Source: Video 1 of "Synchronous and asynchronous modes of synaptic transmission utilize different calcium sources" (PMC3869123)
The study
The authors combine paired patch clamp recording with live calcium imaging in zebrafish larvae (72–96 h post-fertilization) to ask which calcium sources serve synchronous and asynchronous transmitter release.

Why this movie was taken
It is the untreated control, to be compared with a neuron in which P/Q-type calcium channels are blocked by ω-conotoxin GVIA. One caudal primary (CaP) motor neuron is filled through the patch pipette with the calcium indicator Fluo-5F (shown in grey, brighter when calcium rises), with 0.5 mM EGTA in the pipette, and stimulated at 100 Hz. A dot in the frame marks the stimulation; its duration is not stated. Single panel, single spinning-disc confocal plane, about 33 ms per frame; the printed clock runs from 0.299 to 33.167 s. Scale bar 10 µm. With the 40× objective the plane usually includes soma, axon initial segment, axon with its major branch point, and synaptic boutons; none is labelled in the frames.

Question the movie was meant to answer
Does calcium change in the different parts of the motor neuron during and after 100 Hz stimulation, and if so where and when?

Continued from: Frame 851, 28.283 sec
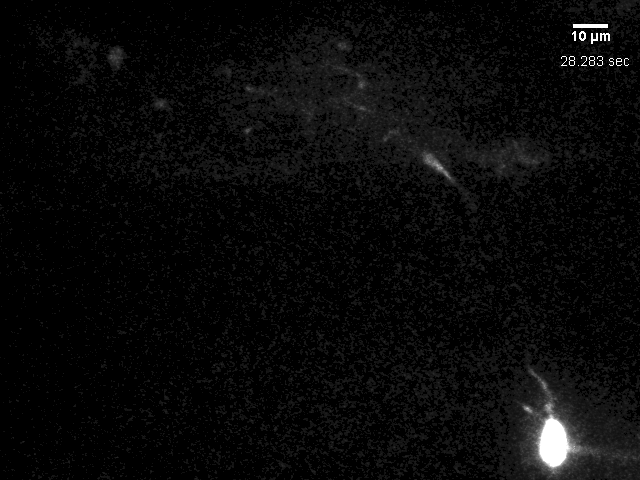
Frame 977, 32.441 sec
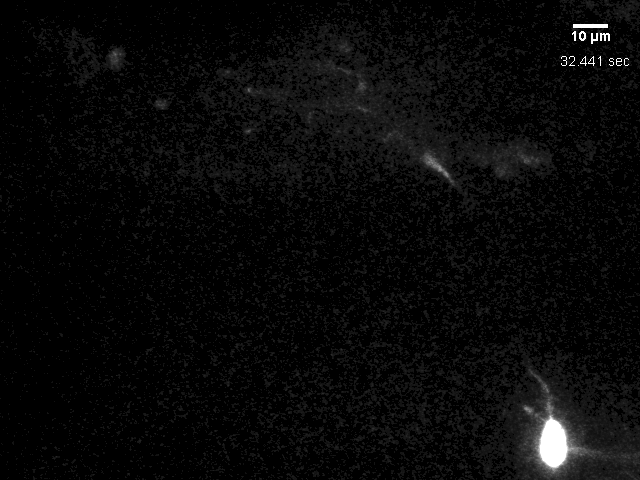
The motor neuron is close to a new steady level about 12.4 s after its last stimulus. Fluo-5F in the trunk and the putative boutons now changes little beyond flicker, and the curved process and the soma's glow dim only slightly. Most of the train's calcium load has therefore probably been extruded or returned to stores, leaving extrusion nearly balanced by leak and slow release from EGTA and mitochondria.

The boutons and the trunk remain brighter than before the train by roughly a quarter to a third of the gain they had when it ended, and the curved process and soma by about 15%. A small, long-lasting calcium residue shared by the whole cell would explain this, and a slight focus change may add to it in the arbor; a calcium-insensitive dye would be needed to separate them.

Across the train, calcium became visible in the readable neurites and arbor within about 0.13 s of the first stimulus and outlasted firing by seconds. The saturated soma rose and recovered over the same period, but its exact time course stays hidden.

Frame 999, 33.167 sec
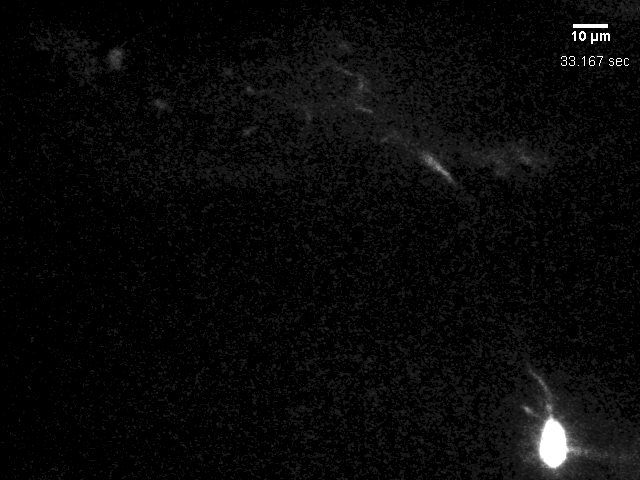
The motor neuron did not visibly change over these last 0.7 s, up to about 13.1 s after its last stimulus. Fluo-5F in the trunk, the curved process and the faint putative boutons varies only within frame-to-frame flicker, and the soma is still saturated. Calcium extrusion is therefore probably almost matched by leak and slow release from stores. The excess over the starting level, shared by boutons, trunk and the parts near the soma, has stopped falling measurably, so it could be a persistent small calcium residue, resting dye brought into focus, or both.

For the question asked, calcium rose in the readable neurites, trunk and putative boutons during firing and declined over seconds afterwards, with the trunk rising later than the rest and in an accelerating second phase. Which channels or stores supplied it, and whether it drove asynchronous release, this control alone cannot show.

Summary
A CaP motor neuron carries spikes from its spinal soma along a branching axon to boutons on muscle, where calcium entry triggers acetylcholine release. Fluo-5F showed no rise from 0.365 to 9.935 s, only slow fading that fits bleaching, after an initial brightening probably caused by the illumination. The 100 Hz train began between 9.935 and 10.001 s. By 10.067 s calcium had risen in the neurites near the soma and in fine branches and putative boutons up to about 150 µm away, too far apart for diffusion from the soma, so these regions probably admitted their own calcium.

Putative boutons had half of their gain within about 0.3 s and kept rising, ever more slowly, until about 13 to 14 s. The trunk, about 85 µm from the soma, hardly rose at first, then accelerated from about 10.7 s and reached half of its gain about 1.3 s after the train began; its core met the display limit from about 11.3 s. Late in the train most boutons lost roughly 15 to 25% of their gain while the trunk and the parts near the soma changed little. The train ended between 19.967 and 20.033 s, about 1,000 stimuli in all. Decline was clear everywhere by 20.6 s, fell with time constants of roughly 2 to 3 s, and slowed toward a level that still held, in boutons and trunk, about a quarter to a third of the gain at 32.4 s. Pumps and exchangers, opposed by calcium leaving buffers and mitochondria, probably set this recovery.

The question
Calcium does change during and after stimulation, and the movie answers this largely. Rises are clear in the curved process (probably proximal axon), the short neurite beside the soma, the trunk and the putative boutons (10.067 to 13.895 s, against the baseline through 9.935 s). Elevation outlasts firing by seconds, with decline from 20.627 to 28.283 s (21.419 s shows it under way).

The soma's bright area also grows within the first 0.1 s of visible response and shrinks promptly after the train, but saturation hides its true time course. Unlabelled boutons, saturation of the trunk and possible focus changes limit the ranking of compartments. Without postsynaptic recordings, and with this control alone, the movie cannot identify the calcium sources or link calcium to asynchronous release.

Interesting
1. The trunk's calcium rises late and accelerates, unlike the immediate, slowing rise in fine branches and putative boutons. A low surface-to-volume ratio explains a slow rise but not an accelerating one, so a second source, such as release from stores inside the axon, is a plausible addition. In the authors' ω-conotoxin GVIA movie, where P/Q channels are blocked, calcium still rises near the soma at once and then travels outward along the axon, reaching parts about 85 to 185 µm away some 2.2 to 3.6 s into the train, which also points to a spreading process. I am moderately confident of the two phases, less so of the source. Blocking ryanodine or IP3 receptors, with unsaturated volumetric imaging and a calcium-insensitive reference dye, would test it.

2. Late in the train the putative boutons lose signal while the trunk holds. Channel inactivation, failed spike invasion or stronger mitochondrial uptake could explain this. I am moderately confident, because the autofluorescent patch and the spots' positions stay steady, but small focus changes or local bleaching are not excluded. Voltage imaging in distal branches would count failures.

3. About 13 s after firing every compartment still sits above its starting level, boutons and trunk by about a quarter to a third of their gain and the parts near the soma by about 15%. A lasting calcium residue is the simplest shared cause, perhaps fed by mitochondria and EGTA, but I am only moderately confident because focus may add to it. A longer recording with a ratiometric dye, with and without block of mitochondrial calcium export, would settle it.

